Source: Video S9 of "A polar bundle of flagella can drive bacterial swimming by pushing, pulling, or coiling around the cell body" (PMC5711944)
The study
The authors fluorescently label the flagella of P. putida, which carries a tuft of several helical flagella at one cell pole, and use high-speed imaging to relate the flagella's arrangement to how the cell swims. Earlier tracking had shown that these cells turn and can change speed, but the flagella were not seen.

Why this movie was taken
It is one of a set of example recordings of single cells, here a swimming cell rather than one stuck to the glass. The strain is KT2440 FliC S267C, whose flagellin carries an added cysteine that binds Alexa 488 maleimide. The single grey channel shows the dye on the flagellar filaments; the cell body is often faintly labelled too. Wide-field fluorescence, recorded close to the cover slip. One panel, 201 frames; the printed clock runs from 0 to 2000 ms, so about 10 ms per frame. Scale bar 2 µm.

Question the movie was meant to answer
How are the flagella placed relative to the cell body and the direction of travel, and does this arrangement change as the cell swims?

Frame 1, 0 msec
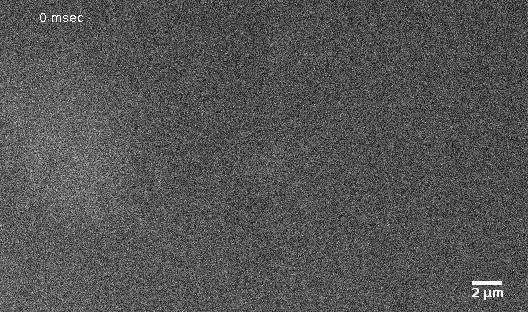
Pseudomonas putida swims by turning a tuft of helical flagella rooted at one pole of its rod-shaped body. Each filament is a polymer of the flagellin FliC, joined by a flexible hook to a rotary motor in the envelope that is driven by ion flow. In polar flagellates generally, a rotating helical bundle can push the body from behind; when the motors reverse, the same tuft can pull from the front or, in some species, fold back around the body. Because the cell cannot coast at this scale, any change in motor rotation or bundle shape should alter its motion within milliseconds. Alexa 488 on the added FliC cysteine makes the filaments themselves visible, so the movie can test where the tuft sits relative to the body and the direction of travel, and whether that changes during swimming.

At 0 ms no cell or filament is resolved. Only a broad, faint haze lies at one side of the field, several micrometres across and far larger than a cell. It is probably dye-labelled bacterium well outside the thin focal layer near the cover slip, though uneven background light could also explain it. The swimmer's flagellar arrangement, rotation and heading therefore cannot yet be read.

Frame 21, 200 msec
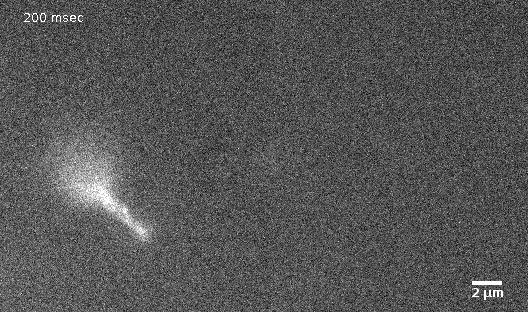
The cell is swimming obliquely into the focal layer, one end first, which supports the earlier guess that the haze was an out-of-focus bacterium. Its leading end condenses from a faint disc at 30 ms to a compact spot at 70 ms. A narrow, slightly zigzag structure then sharpens behind it, while the rear remains a broad blur. From 70 to 200 ms the tip advances about 4 µm, roughly 30 µm/s in projection, so the motors are probably driving steady propulsion.

By 200 ms the sharp part is 4–5 µm long, more than a typical cell body, and its waviness suggests turns of a helical flagellar bundle. FliC filaments therefore probably occupy the front, either reaching ahead of the body to pull it or lying along it. A weakly labelled body leading a bundle behind it is not excluded, because neither the body nor the flagellated pole is resolved. The growing length reflects entry into focus, not filament growth, and no change of swimming mode is visible.

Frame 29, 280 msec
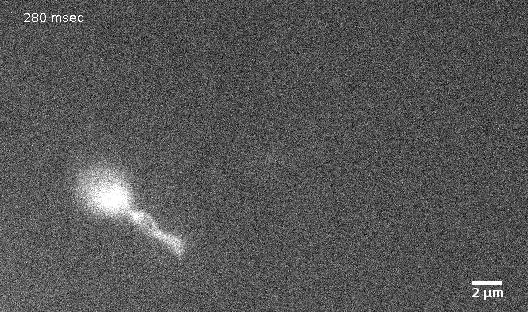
The cell keeps swimming with its narrow, wavy end in front, its tip moving about 2.5 µm in 80 ms, again near 30 µm/s, so the motors are sustaining thrust without a stop or reversal. The rear blur shrinks into a brighter, rounded mass, which means the back of the cell is also coming into the focal layer as the cell levels out along the cover slip.

The front part, about 4–5 µm long, changes its zigzag between frames and shows an open, loop-like stretch by 280 ms. This strengthens the case for helical FliC filaments at the front, probably rotating, though 10 ms sampling is too coarse to read their rate or handedness. A bare body leading a trailing bundle now looks less likely. If the rear mass is the body, the tuft is pulling it; if a weakly labelled body lies inside the zigzag, the filaments are wrapped around it and the rear mass is their distal part. The body outline cannot yet decide between these.

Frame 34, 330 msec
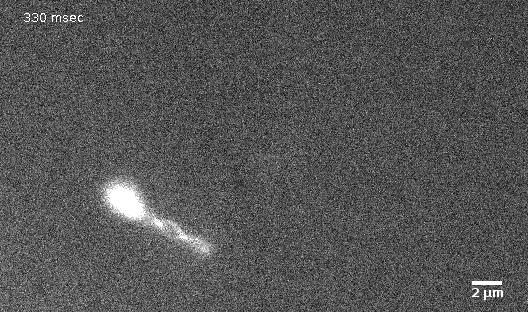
The cell keeps swimming with its FliC filaments in front. Over 50 ms the leading tip advances about 1.8 µm and the rear mass about 1.2 µm, so speed stays near 25–35 µm/s with no stop or reversal. Meanwhile the long axis swings by several degrees, perhaps a wobble or slight curve near the glass.

The rear mass comes closer to focus, shrinking to an intense oval about 2.5–3 µm long, aligned with the axis and tapering into the front part. Its size and outline fit a dye-labelled body better than loose filament ends, which shifts the balance toward a tuft pulling the body from ahead. The blur swells and shrinks between frames, possibly because the body rocks as it counter-rotates against the tuft.

The front 5 µm keeps changing its pattern of crossings and open loops, as expected of rotating helices. Wrapping around a weakly labelled body there is not excluded, since the rear mass is still blurred and saturated.

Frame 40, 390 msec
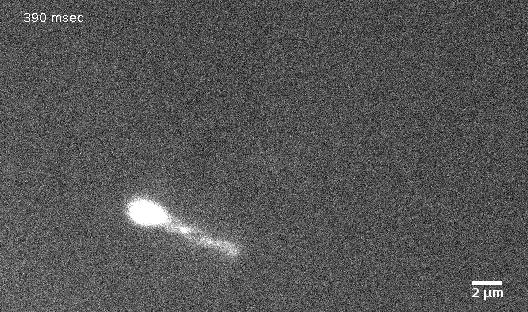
The cell keeps swimming tuft-first and is now following a gentle curve. Over 60 ms the tip advances about 2 µm and the rear mass about 1.8 µm, so thrust holds near 30 µm/s with no stop or reversal. The long axis turns about 7° in the same direction, mostly after 360 ms, which favours real curving over wobble alone. Near glass, a body and tuft counter-rotating against each other usually feel unequal drag and swim in arcs, which probably applies here.

The rear mass tightens to about 2.7 by 1.9 µm and rocks, lying steeper than the front part at 380 ms and flatter at 390 ms. A stiff body hinged on flexible hooks and counter-rotating would do this, adding support for pulling. The FliC filaments ahead stay about 5 µm long with shifting bright crossings, so their placement has not changed. The saturated mass still hides the flagellated pole, so wrapping remains possible.

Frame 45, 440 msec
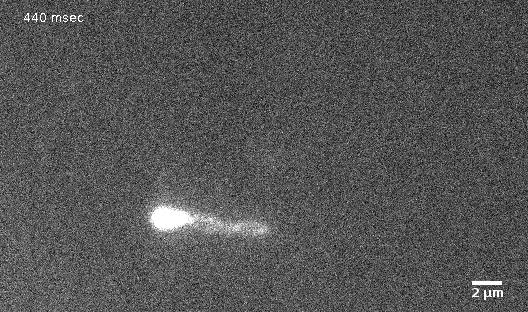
The cell is turning faster while it keeps swimming with its tuft in front. Its long axis swings about 17° in 50 ms, compared with 7° over the previous 60 ms, in small, similar steps from frame to frame. The rear mass still advances about 1.6 µm, roughly 30 µm/s, along the axis, while the FliC tip sweeps sideways as well as forward, about 2.5 µm. The cell is therefore steering under steady thrust, without a stop or reversal, along an arc of only about 5 µm radius. Drag near the glass could explain this, although a small change in the tuft's angle at its hooks is also possible.

The rear mass rocks against this smooth turn, steeper at 400 and 420 ms and flatter at 410 and 440 ms. This fits a counter-rotating body, but 10 ms sampling cannot give a reliable rate. The filaments ahead remain about 5 µm long, so pulling stays the better reading. Glare from the rear mass still hides the flagellated pole.

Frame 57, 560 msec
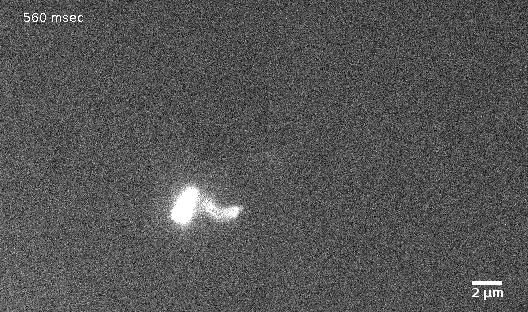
The cell stops swimming, and its flagellated pole is then swung onto a new heading. It advances only about 0.5 µm by 460 ms, and the body then shifts only about 0.2 µm until 520 ms, so at this scale the tuft's forward thrust has collapsed. The tuft's tip still drifts sideways by almost 1 µm, carrying the long axis farther in the direction of the earlier curve. The FliC filaments also change shape and open into loops near the body, so motors are probably still turning, perhaps switching direction or out of step.

The tuft bends and frays at 540 ms. Between 540 and 560 ms the body swings some 75°, with an intermediate tilt at 550 ms, and comes to lie steeply across its former path. This swing can be followed step by step: the pole that carried the tuft becomes the upper pole, and the filaments leave near it as a short, bent hook about 3 µm long. Unequal filament forces about flexible hooks could give this torque, and the shortening could be tilt, recoiling or the start of folding back.

The body is now resolved as a rod about 2.6 µm long, and the flexing tuft holds no rigid body. Wrapping during the earlier run is therefore unlikely, and pulling is strongly supported. Rotation sense remains unreadable.

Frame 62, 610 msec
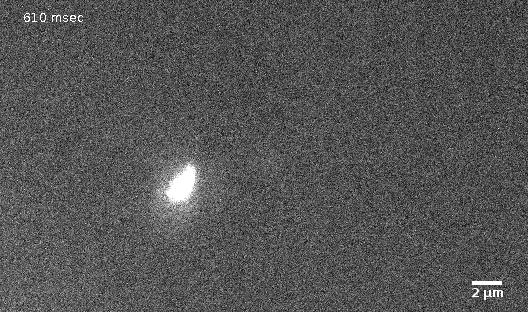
The cell is leaving its stall and starting a new run across its old path, with its flagellated pole still in front. The body creeps only about 0.1 µm per frame until 580 ms, then covers about 1.1 µm over the next 30 ms, or 30–40 µm/s, with its tapered upper end leading. Net thrust has therefore returned, in a direction very different from the earlier pulling run. The body's tilt changes by no more than about 30° from one frame to the next, and it never shortens as if seen end-on, so a swap of its two poles is very unlikely. The leading pole is therefore the one that carried the tuft.

The tuft has reorganised at the same time. The side hook blurs into a fan by 570 ms and is lost from focus by 580 ms; a faint plume then appears behind the lower, rear end at 600 and 610 ms. FliC filaments rooted in front but showing behind have probably folded back along the body, the start of wrapping. A pushing tuft would need its root at the rear pole.

In P. putida, pulling and wrapping both use clockwise motor rotation, and wrapping is thought to follow a change in motor torque (PMC9765564), so no reversal is needed here. Body glare hides the root and any coils, and rotation sense is unreadable.

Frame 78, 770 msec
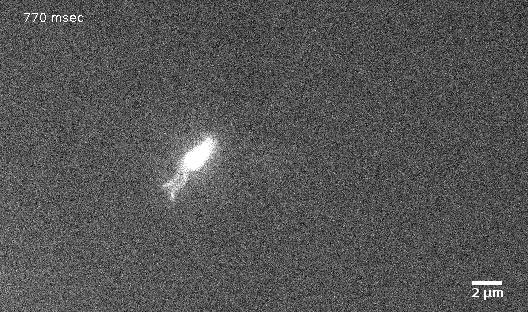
The cell is swimming on its new heading, but slowly, with its flagellated pole leading and FliC filaments extending behind it. The body covers about 2.2 µm in 160 ms, roughly 14 µm/s or half the earlier pulling speed, so the burst before 610 ms did not last. Its path bends to the right, by some 20–30° between 650 and 750 ms, opposite to the leftward curve of the pulling run. The body also rocks from one frame to the next, mostly by 10–25°, and the filaments shift side with the same two-frame rhythm. The body is therefore probably rotating against the filaments at a rate that 10 ms sampling cannot pin down.

The rear plume sharpens from 680 ms into a narrow bundle by 720 ms and shows a two-pronged fork at 770 ms, so at least two strands are not held together at their ends. Only about 2 µm projects past the rear pole, against 5 µm during pulling, and the missing length is close to that of the body. With the tuft rooted at the leading pole, filaments folded back and wrapped around the body are the best explanation. Slow swimming fits, because the wrapped mode of P. putida is slower (PMC9765564). A pushing tuft shortened by tilt is much less likely, although the saturated body hides any coils.

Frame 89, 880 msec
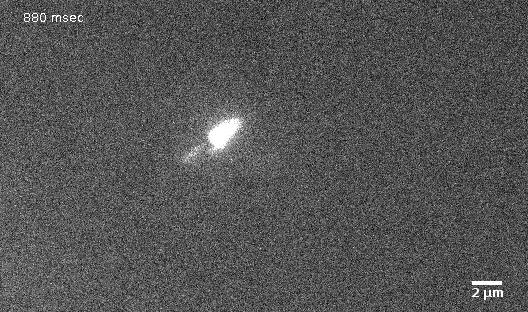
The cell keeps swimming in the same arrangement, with FliC filaments trailing about 2 µm behind the rear pole. The body advances about 2.2 µm in 110 ms, near 20 µm/s, faster than before but still slower than the pulling run. Its axis becomes roughly 10° flatter and its path turns by a similar amount, so the cell is still curving to the right.

The rear filaments change from a fork at 770 ms to a narrow strand with a splayed end at 790 ms, then a kinked strand at 810 ms, as expected if flexible helices are rotating. From 810 ms a kinked strand reaching the body's flank beside the rear pole alternates with a short, straighter, dimmer one in almost every second frame. This repeated return suggests rotation seen at two alternating phases, and strands leaving from the flank fit filaments coiled around the body from the leading pole.

After 820 ms the filaments are on average about a quarter dimmer while their visible length barely changes, so they have probably tilted slightly out of focus rather than changed arrangement. The saturated body still hides any coils.

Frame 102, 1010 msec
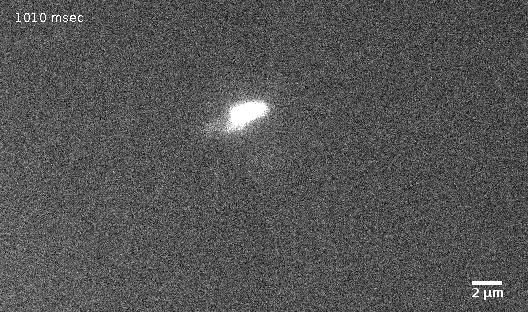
The cell keeps its filaments behind it, but swims a little more slowly and less in line with its body. It covers about 2.0 µm in 130 ms, near 16 µm/s against about 20 µm/s before. Averaged over its rocking, its axis flattens by roughly 20°, while its path stays close to its former direction, so some motion is sideways. Net thrust has probably weakened or tilted slightly. The sharpest tilts, such as between 970 and 990 ms, are reversed in the next frame and belong to the body's wobble.

The FliC filaments remain dimmer than they were before 820 ms. They form one kinked strand about 2.5 µm long at 900–920 ms, again meeting the body on the flank near the rear pole, as wrapped filaments would. The strand splits at 940 ms, and it then shifts between a broad fan, a strand well off the body axis and a faint plume. A clear strand is back at 1000 ms between faint views at 990 and 1010 ms, so these shapes are better read as turns of rotating filaments moving through focus than as a loosening bundle. No unwrapping is resolved.

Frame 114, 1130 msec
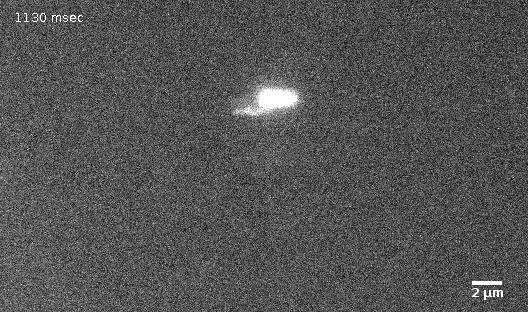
The cell keeps swimming with its filaments behind it and resumes its rightward curve. The body advances about 2.2 µm in 120 ms, near 18 µm/s, so net thrust persists at little more than half the pulling speed. Its path turns by roughly 20°, bringing its motion back closer to its body axis, so the earlier misalignment did not lead to another reorientation. From about 1070 ms the body rocks by some 10–25° from one frame to the next, as expected when it counter-rotates against the filaments.

The FliC filaments brighten again from 1020 ms, still projecting only about 2 µm, which supports tilt as the cause of their dimming. They form an S-shaped strand reaching the rear's upper flank at 1050 ms, then from 1080 ms leave by the upper and lower flank in alternate frames, running off the lower flank at 1130 ms. When the rear pole swings to one side, the strand tends to lie on the other. Filaments coiled around the body from the leading pole would shift their exit point in this way as they turn, whereas a tuft rooted at the rear pole should follow that pole. Glare still hides any coils.

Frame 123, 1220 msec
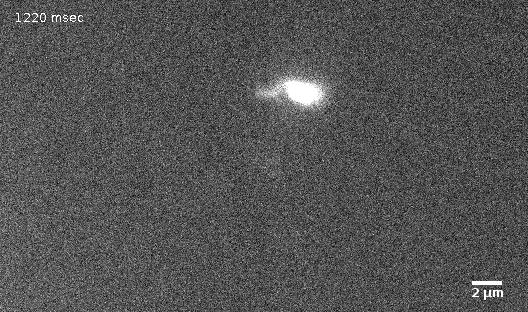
The cell keeps swimming with its filaments behind it, and the way they leave the body continues to support wrapping. The body advances about 1.8 µm in 90 ms, near 20 µm/s, so thrust is unchanged without a stop or reversal.

The projecting FliC filaments move from the lower flank at 1130 ms to the upper flank at 1140 ms, then keep changing sides frame by frame: mostly below at 1150 and 1170 ms, above at 1160 and 1180 ms. At 1180 ms a strand arches from behind the rear pole onto the body's upper side, and at 1190 ms a strand above coexists with a short spur on the lower rear flank. This rhythm fits rapid rotation, sampled too coarsely to give a rate. Filaments wound around the body from the leading pole would leave it ahead of the rear pole and alternate sides like this; a bundle rooted at the rear pole should converge there. The saturated body still hides the coils themselves.

The body axis swings by as much as 35° between extremes at 1140 and 1220 ms, tilting back and forth between frames, while the path stays nearly straight over this interval. This is therefore mainly wobble, probably from counter-rotation.

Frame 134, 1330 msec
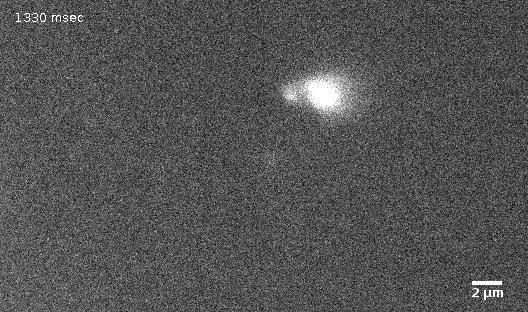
The cell keeps swimming with its filaments behind it, but it is probably pitching out of the focal plane. Its body loses its clear oval outline and becomes a rounder mass by 1280 ms, and a broad haze grows around the leading end while the rear filaments stay sharper. The front has therefore tilted away from the plane, perhaps leaving the glass, although the direction cannot be read.

Tilt can also explain the lower apparent speed: body and filament tip both advance only about 1.4 µm in 110 ms, near 13 µm/s. A true drop in thrust is possible, but no stop or reversal appears. The path also bends farther to the right in projection, by some 20°, continuing the curve of this run.

The FliC filaments project 1–2 µm and keep changing place, as a strand along the upper flank at 1250 ms, one from the lower flank at 1260 ms, a forked end at 1270 ms and a compact strand near the upper side at 1290 ms. This continued switching fits rotation of a wrapped bundle, but the stronger body glare makes it no better evidence than before.

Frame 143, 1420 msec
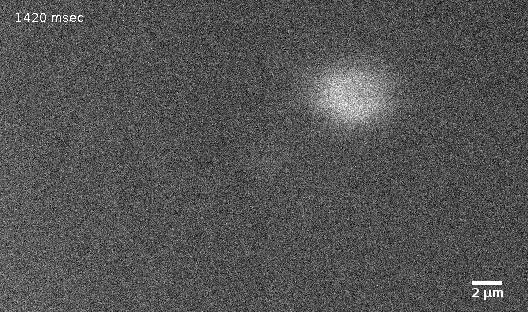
The cell is swimming out of the focal layer, front end first, with its filaments still behind it. The body blurs from 1340 ms and spreads into a haze about 5 µm wide by 1420 ms. The narrow rear FliC strand is still visible at 1380 ms, is faint at 1390 ms and is lost by 1400 ms. This order confirms the pitch suggested at 1330 ms. The cell is probably climbing from the glass into the fluid, though defocus alone cannot tell up from down.

Thrust continues: the rear tip advances about 1.3 µm in 60 ms, near 20 µm/s, and the blurred body keeps a similar pace. That speed omits motion in depth, so a lasting loss of thrust before 1330 ms now looks unlikely. The body briefly sharpens at 1390 ms, probably from wobble while rotating.

The last visible filaments still project behind, as they have throughout this run, but a switch of arrangement after 1400 ms would go unseen.

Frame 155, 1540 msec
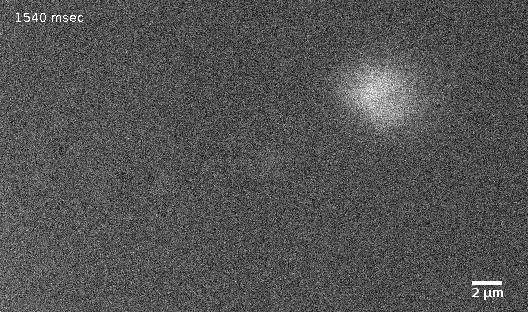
The cell keeps swimming out of focus, so its motors are still delivering thrust. The centre of the haze advances about 1.8 µm in 120 ms, near 15 µm/s and steadily in one direction, well beyond what diffusion would give a body this size in that time. No stop, reversal or sharp turn like the one after 460 ms appears.

The haze stays about 5 µm wide and of similar brightness, so the cell is probably no longer moving away from the focal plane quickly. The climb I inferred at 1420 ms has therefore slowed or levelled into a path roughly parallel to the glass. The trailing side is brighter and more sharply edged at 1460, 1500 and 1520 ms, as if the rear still lies nearer focus than the front. Its prominence varies between frames, possibly from continued wobble.

No FliC filament is resolved, so the flagellar arrangement cannot be read, although the similar speed gives no sign of a mode change.

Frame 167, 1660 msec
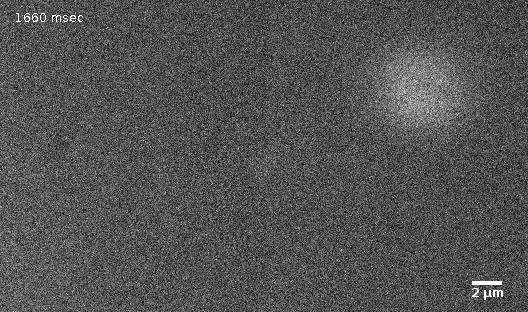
The cell keeps swimming forward while moving farther from the focal layer, so its motors are still producing net thrust. Its blurred image advances about 2.8 µm in 120 ms, or 23 µm/s, on a nearly straight course without a stop, reversal or sharp turn. The haze widens from about 5 to 6 µm and dims, mostly by 1600 ms. Dimming alone could be dye bleaching, but widening points to greater depth, so the levelling I inferred at 1540 ms was at most brief. The brighter trailing side disappears by 1580 ms, probably because the rear is now also well out of focus.

The projected speed is higher than the 15 µm/s before 1540 ms. Less drag away from the glass or a shallower pitch could explain this, although the changing haze makes its centre uncertain. Speed alone does not show a mode switch, and with no FliC filament resolved, whether the tuft stays wrapped cannot be tested here.

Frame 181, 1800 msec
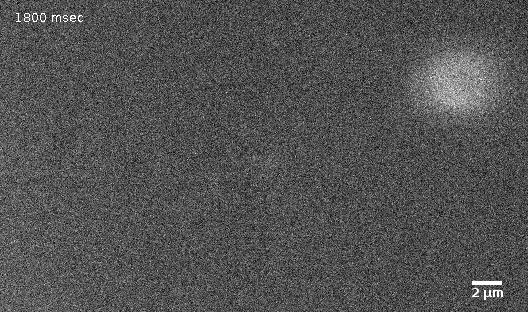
The cell keeps swimming forward out of focus, but its drift away from the focal layer has ended and it is probably edging back. The haze stays about 6 µm wide and dim until 1750 ms, then is nearer 5 µm and brighter at 1780 and 1800 ms. Bleached dye cannot recover this way, so depth or body tilt, rather than bleaching, probably also explains most of the dimming before 1660 ms. The small fluctuations before 1750 ms suggest that wobble contributes, and 1800 ms is already slightly broader than 1780 ms, so a lasting return toward the glass is not established.

The blurred body advances about 2.5 µm in 140 ms, near 18 µm/s, in even steps on an almost straight path. The motors therefore sustain thrust without a stop or reversal, at about the speed seen when filaments were visible behind the body. No FliC filament is resolved, so a continued wrapped arrangement is plausible but untested.

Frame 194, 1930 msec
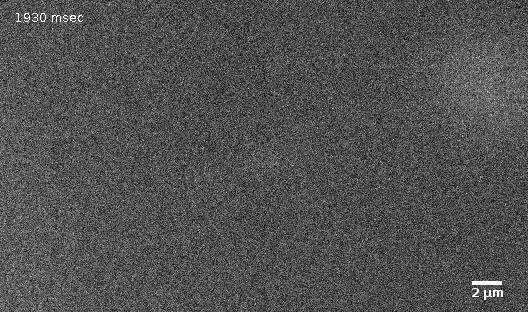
The cell is swimming away from the focal layer again, so the possible return I inferred at 1800 ms was brief. The blurred body stays fairly bright until 1820 ms, then widens from about 5 µm to at least 7–8 µm and fades almost into the background by 1930 ms. Bleaching cannot broaden a blur, so increasing depth is the main cause, and the fast spreading after 1840 ms suggests a steeper pitch than before, probably farther into the fluid.

The centre of the haze shifts about 1.8 µm in 130 ms, near 14 µm/s. The lower projected speed need not mean weaker thrust, because more of the motion is probably now in depth, and the faint, partly cropped haze makes its centre uncertain. No stop or reversal is evident, although a slight late bend in the course is within that uncertainty. No FliC filament is resolved, so the arrangement behind this run, wrapped or pushing, cannot be tested here.

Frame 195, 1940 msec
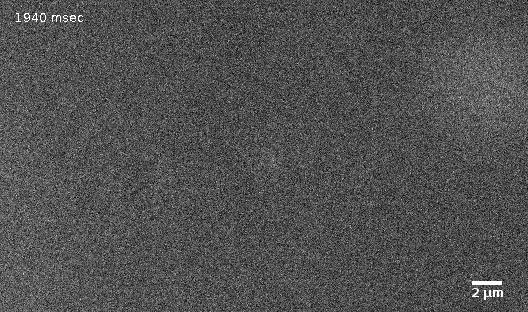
The cell shows no resolvable change over these 10 ms. Its blurred image stays at least 7–8 µm wide, faint and partly cut off by the edge of the field, so the body is still far from the focal layer. At the recent 14–20 µm/s it would advance only 0.15–0.2 µm, too little to measure in such a haze. Continued swimming is therefore likely from the preceding run, but this frame does not show it, nor could it reveal a brief pause or motor switch.

No FliC filament is resolved, so the arrangement remains untested since about 1400 ms. What stands is the earlier sequence: a tuft extending ahead of the body during the faster run, a stall with a sharp reorientation, then a slower run with the same pole leading but filaments projecting behind. Wrapping around the body explains that second run best, although the coils themselves were never resolved.

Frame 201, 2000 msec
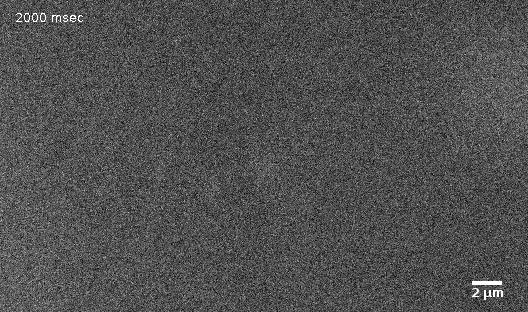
The cell is probably still swimming, now out of the field and farther from the focal layer, so the recording ends without another view of its flagella. Over 60 ms the inner edge of its blurred image shifts outward by roughly 1 µm along the earlier course, compatible with the preceding 14–20 µm/s. Fading and cropping make that edge too uncertain for a real speed, however, and a brief pause or turn could be missed. The haze dims gradually, with neighbouring frames fluctuating. Exit from the field and greater depth both probably contribute, and their shares cannot be separated.

No FliC filament is resolved, so these frames add nothing to the choice between wrapped and pushing filaments in the second run. They also give no sign of a second reorientation. The one clearly seen change of arrangement therefore remains the one around the stall at 460–600 ms, when filaments ahead of the body gave way to filaments behind it.

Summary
*Pseudomonas putida* swims by rotating a polar tuft of helical FliC filaments through flexible hooks, while its body counter-rotates. This cell came into focus from about 30 ms, swimming near 30 µm/s. By 330–440 ms it showed a tuft about 5 µm long ahead of the body, most likely pulling it. The run curved increasingly to the left from 360 to 440 ms. Around 460–520 ms the cell stalled although its filaments kept changing shape and drifting sideways, so net forward thrust had collapsed while motors were probably still turning. Between 540 and 560 ms the body swung some 75°, carrying the flagellated pole round, and the tuft bent and shortened. From 580 ms the cell left on a new heading with that same pole in front, and filaments became visible behind it from 600 ms. It then mostly moved at 13–20 µm/s along a path curving to the right, rocking from frame to frame, with only about 2 µm of filament projecting past the rear pole, most likely because the tuft was wrapped around the body. It pitched out of focus by 1400 ms, kept moving, and was leaving the field by 2000 ms.

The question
The movie largely answers this. The arrangement changes: filaments lie ahead of the body in the first run (best at 330–440 ms) and behind it in the second (680–1290 ms), with the switch around the stall and turn at 460–600 ms. Pulling in the first run is strongly supported. Wrapping in the second is well supported, because the body's swing can be followed step by step and puts the tuft-bearing pole in the lead, little filament projects behind, and strands leave the body's flanks on alternating sides (810–890, 1050–1190 ms). A pushing tuft would need its root at the rear pole. Body glare hides the coils themselves, rotation sense is unreadable, and nothing can be said about arrangement after 1400 ms.

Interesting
1. The second run was roughly half to two-thirds as fast as the first. Slower swimming is known for the wrapped mode of *P. putida* (PMC9765564). Wrapped filaments may give less thrust per turn, or the motors may turn more slowly. The difference is fairly certain here, its cause is not, since tilt lowers projected speed. Three-dimensional tracking with kilohertz filament imaging could measure both, and would also resolve the rocking that this recording samples only about twice per apparent cycle.

2. Filaments kept moving through the 60 ms stall, then frayed. Motors in one tuft may switch out of step, cancelling thrust and turning the body. Alternatively no motor reverses: pulling and wrapping both use clockwise rotation, and a change in torque is thought to trigger wrapping (PMC9765564). I am moderately confident of the stall and much less of its cause. Faster imaging of sparsely labelled filaments, in wild type and in *cheY* mutants locked in one rotation sense, could test this.

3. The two runs curved in opposite directions: the first to the left with a radius of about 6 µm, the second to the right by some 70° between 650 and 1250 ms, a radius near 8 µm. Near glass, wrapping the filaments around and behind the body may reverse which end of the cell rolls which way, and so the side to which drag steers it. One cell makes this tentative, and a pushing tuft could also curve to the right. Many cells tracked at known heights, sorted by arrangement, would test it.

